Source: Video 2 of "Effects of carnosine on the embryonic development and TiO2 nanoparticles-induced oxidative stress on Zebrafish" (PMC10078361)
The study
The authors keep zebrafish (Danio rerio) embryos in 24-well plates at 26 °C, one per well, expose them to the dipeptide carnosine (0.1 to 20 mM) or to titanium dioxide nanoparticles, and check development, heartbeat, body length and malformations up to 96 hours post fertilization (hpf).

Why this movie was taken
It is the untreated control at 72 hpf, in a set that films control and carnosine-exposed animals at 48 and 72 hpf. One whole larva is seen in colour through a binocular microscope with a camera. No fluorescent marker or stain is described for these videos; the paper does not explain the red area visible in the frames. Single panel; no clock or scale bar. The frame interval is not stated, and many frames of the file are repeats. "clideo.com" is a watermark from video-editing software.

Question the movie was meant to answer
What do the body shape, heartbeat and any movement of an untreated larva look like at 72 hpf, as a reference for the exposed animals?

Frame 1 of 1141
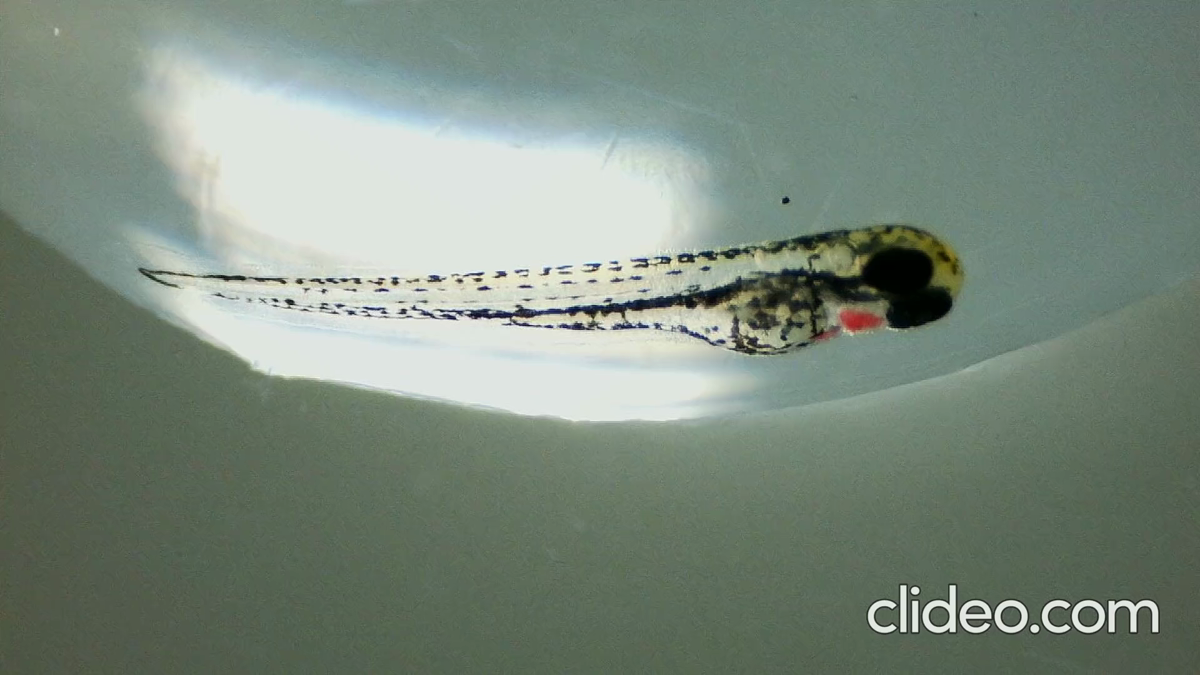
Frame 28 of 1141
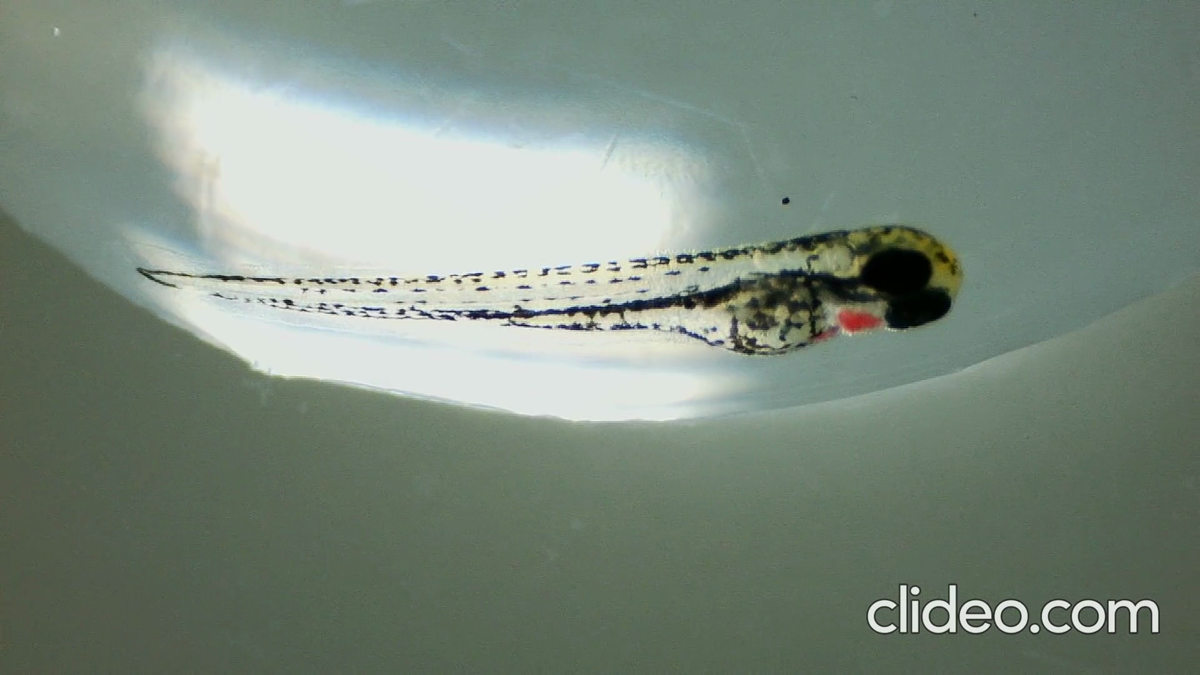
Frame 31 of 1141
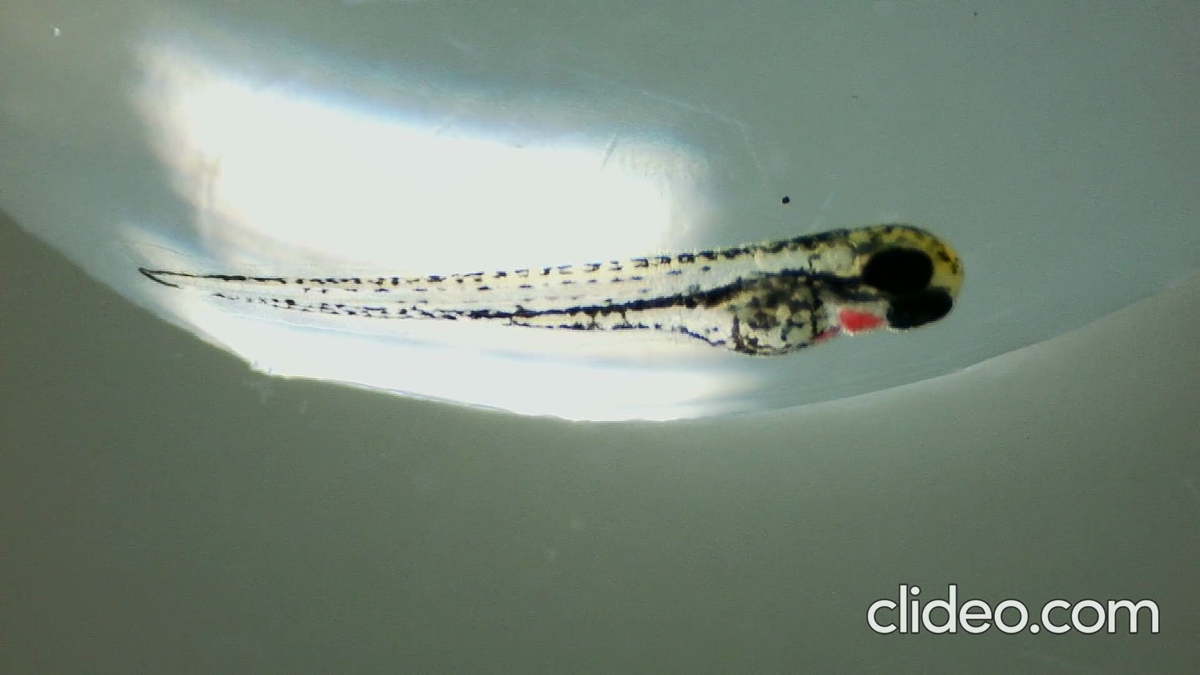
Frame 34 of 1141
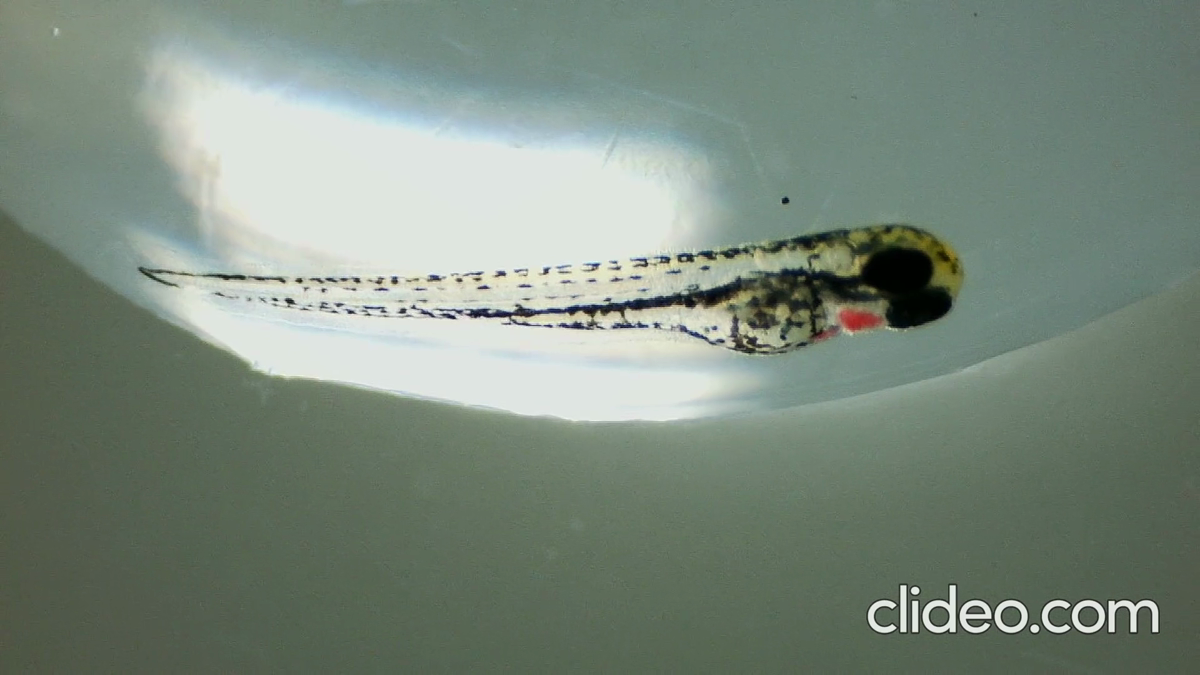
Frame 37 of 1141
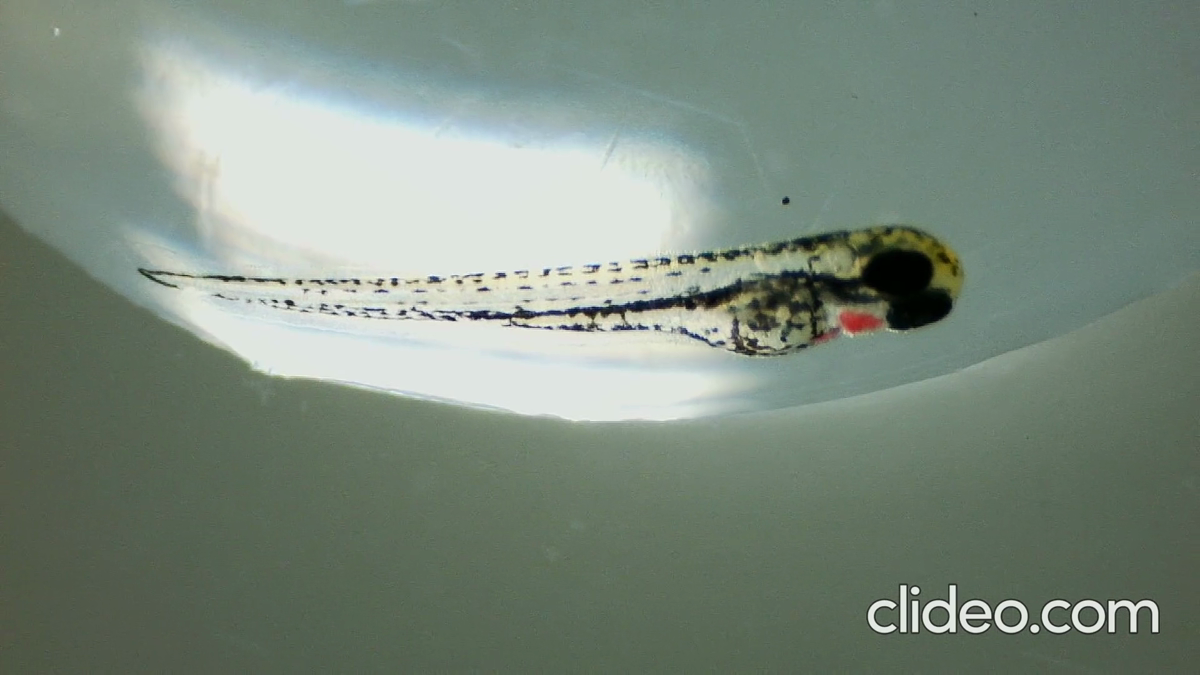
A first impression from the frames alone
A possibly silent ventricle beside a regularly beating inflow chamber in an untreated control. Seen: the compact blood-coloured patch keeps its outline and colour through about 140 regular beats of the pale tissue just behind it. Known: a working ventricle at 72 hpf should narrow and refill once per atrial beat, and zebrafish this young can survive for days without circulation, so a normal body shape does not rule out a failing ventricle. Inference: the atrium may drive a rhythm that the ventricle does not follow, either because its muscle barely contracts or because conduction across the atrioventricular canal fails. The colour could also be blood pooled beside the heart. The absence of obvious pericardial swelling is unexpected for long-standing failure, so a recent onset, such as handling or light stress, is possible. This matters because the animal serves as the healthy reference.

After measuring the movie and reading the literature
Still blood patch beside a beating heart region
In the one 72-hour untreated larva filmed as the healthy reference, pale tissue at the front of the yolk beats regularly while a deep-red, blood-coloured patch right beside it hardly changes size; whether the patch is a motionless heart chamber or blood lying beside the heart cannot be decided.

What cannot be shown comes first: no test on this file places the red patch inside the ventricle, shows whether blood circulates, or reveals a cause. The trunk-flow map was undecided, and there is only one untreated 72 hpf larva.

The observation itself holds in that larva. Pale tissue at the front of the yolk beats with a sharp rhythm, about 142 times, in a single spot of the frame. The frequency is close to one eighth of the frame rate, which could suggest a codec pattern, but Videos 4 and 8 beat at other frequencies, each at the heart.

The red patch just ahead barely takes part. In about 59 beats of unregistered pixels its area amplitude is 0.29 px against a background of 0.61; an artificial 2 % shrinkage gives 8 px raw and 1.7-4.7 px after recompression. Over about 118 beats there is no area line at the beat or half of it. A working ventricle changes far more (established knowledge). It is not perfectly still: its centre rocks by 0.03 px, lower thresholds give a weak area signal of about 0.1 %, and coherence is above background. I read these as passive tugging or registration leakage, since the registration window contained the heart.

Siblings support the contrast only in part. By eye none of five opened movies has so red a patch. Measured redness is 116 here and 31 in Video 4, under different lighting. Video 4 shows pink tissue beating and two areas of opposite phase, but it is the only clean positive control among four.

The patch lies where a ventricle should, so a blood-filled ventricle that does not contract while the atrium beats is the leading inference, about 45 %. Blood lying outside the heart is nearly as likely, about 40 %: the beating zone alone is almost as large as a sibling's whole heart and may hold both chambers. Muscle failure, conduction block and dying-animal arrest are untested.

The paper reports beat presence and rate only, all called physiological, and its Figure 1 control still shows no red patch. Figures 3 and 5-7 were not opened. The nearest paper I opened reports heart malformations in 2.6 % of 502 untreated survivors, so one abnormal control is unsurprising. What remains new is this single example, useful as a warning that a beat count may pass such a larva. Close-up imaging of both chambers and of trunk red cells would settle it.

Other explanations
1) Blood pooled or clotted outside the heart beside a small, pale, whole beating heart: about 40 %. For: size of the beating zone, stillness, intense colour, separate red strip at the yolk front. Against: smooth chamber-like shape. 2) Working ventricle hidden by projection, focus or compression: about 10 %. Against: 2-20 % synthetic shrinkage survives x264, green and blue means 54-60 are not clipped, and Video 4 shows such motion. For: motion along the line of sight is not excluded; the original encoder settings are unknown; only 1 of 4 sibling movies is a clean positive control. 3) Beat line is codec or frame-repeat artefact: under 3 %. For: 0.124 is close to 1/8, and a line near 0.248 appears in the eye too. Against: Videos 4 and 8 have their own frequencies, 0.137 and 0.134, each confined to the heart. 4) Pigment or stain rather than blood: about 3 %.

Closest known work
Nearest opened: PMC12568098 (passages), historical controls including 24-well plates at 26 C; heart malformations in 2.6 % of 502 surviving untreated larvae at 96 h. Same: spontaneous heart abnormality in untreated larvae. Differs: no still blood patch or chamber motion in the passages read. What is left as new is only this single recorded example. PMC10801847 (opened by keyword, no match): genetic control of contraction through Tnnt2a. PMC11266798 (opened by keyword, no match): altered contraction and heart matrix. PMC13045001 (opened by keyword): hypoxia with cardiac dysfunction; no chamber description in the passages returned. PMC7785991 (abstract only): MCU mutants with weak contraction and sinus arrest. From memory, untested: silent-ventricle zebrafish mutants with a beating atrium (half-hearted, island beat); my searches did not return them.

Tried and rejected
Codec or frame-repeat origin of the beat. Compression hiding the contraction (the first attempt, a check, returned nothing). Fixed 2:1 response. Trunk blood flow by flicker map: pigment edges dominate, undecided. Two chambers in the main beating zone: fragmented, undecided. Absolute BPM: frame rate unknown. The reddest-pixel test is not specific: in Video 8 only 1.4 % of reddest pixels exceed twice noise, because the selection includes the eye ring, and in Videos 6 and 10 only 15 % (noisy or misplaced boxes); only Video 4 (50 %) is a usable positive control. The area test was not run on the siblings. Redness across movies depends on lighting and focus.

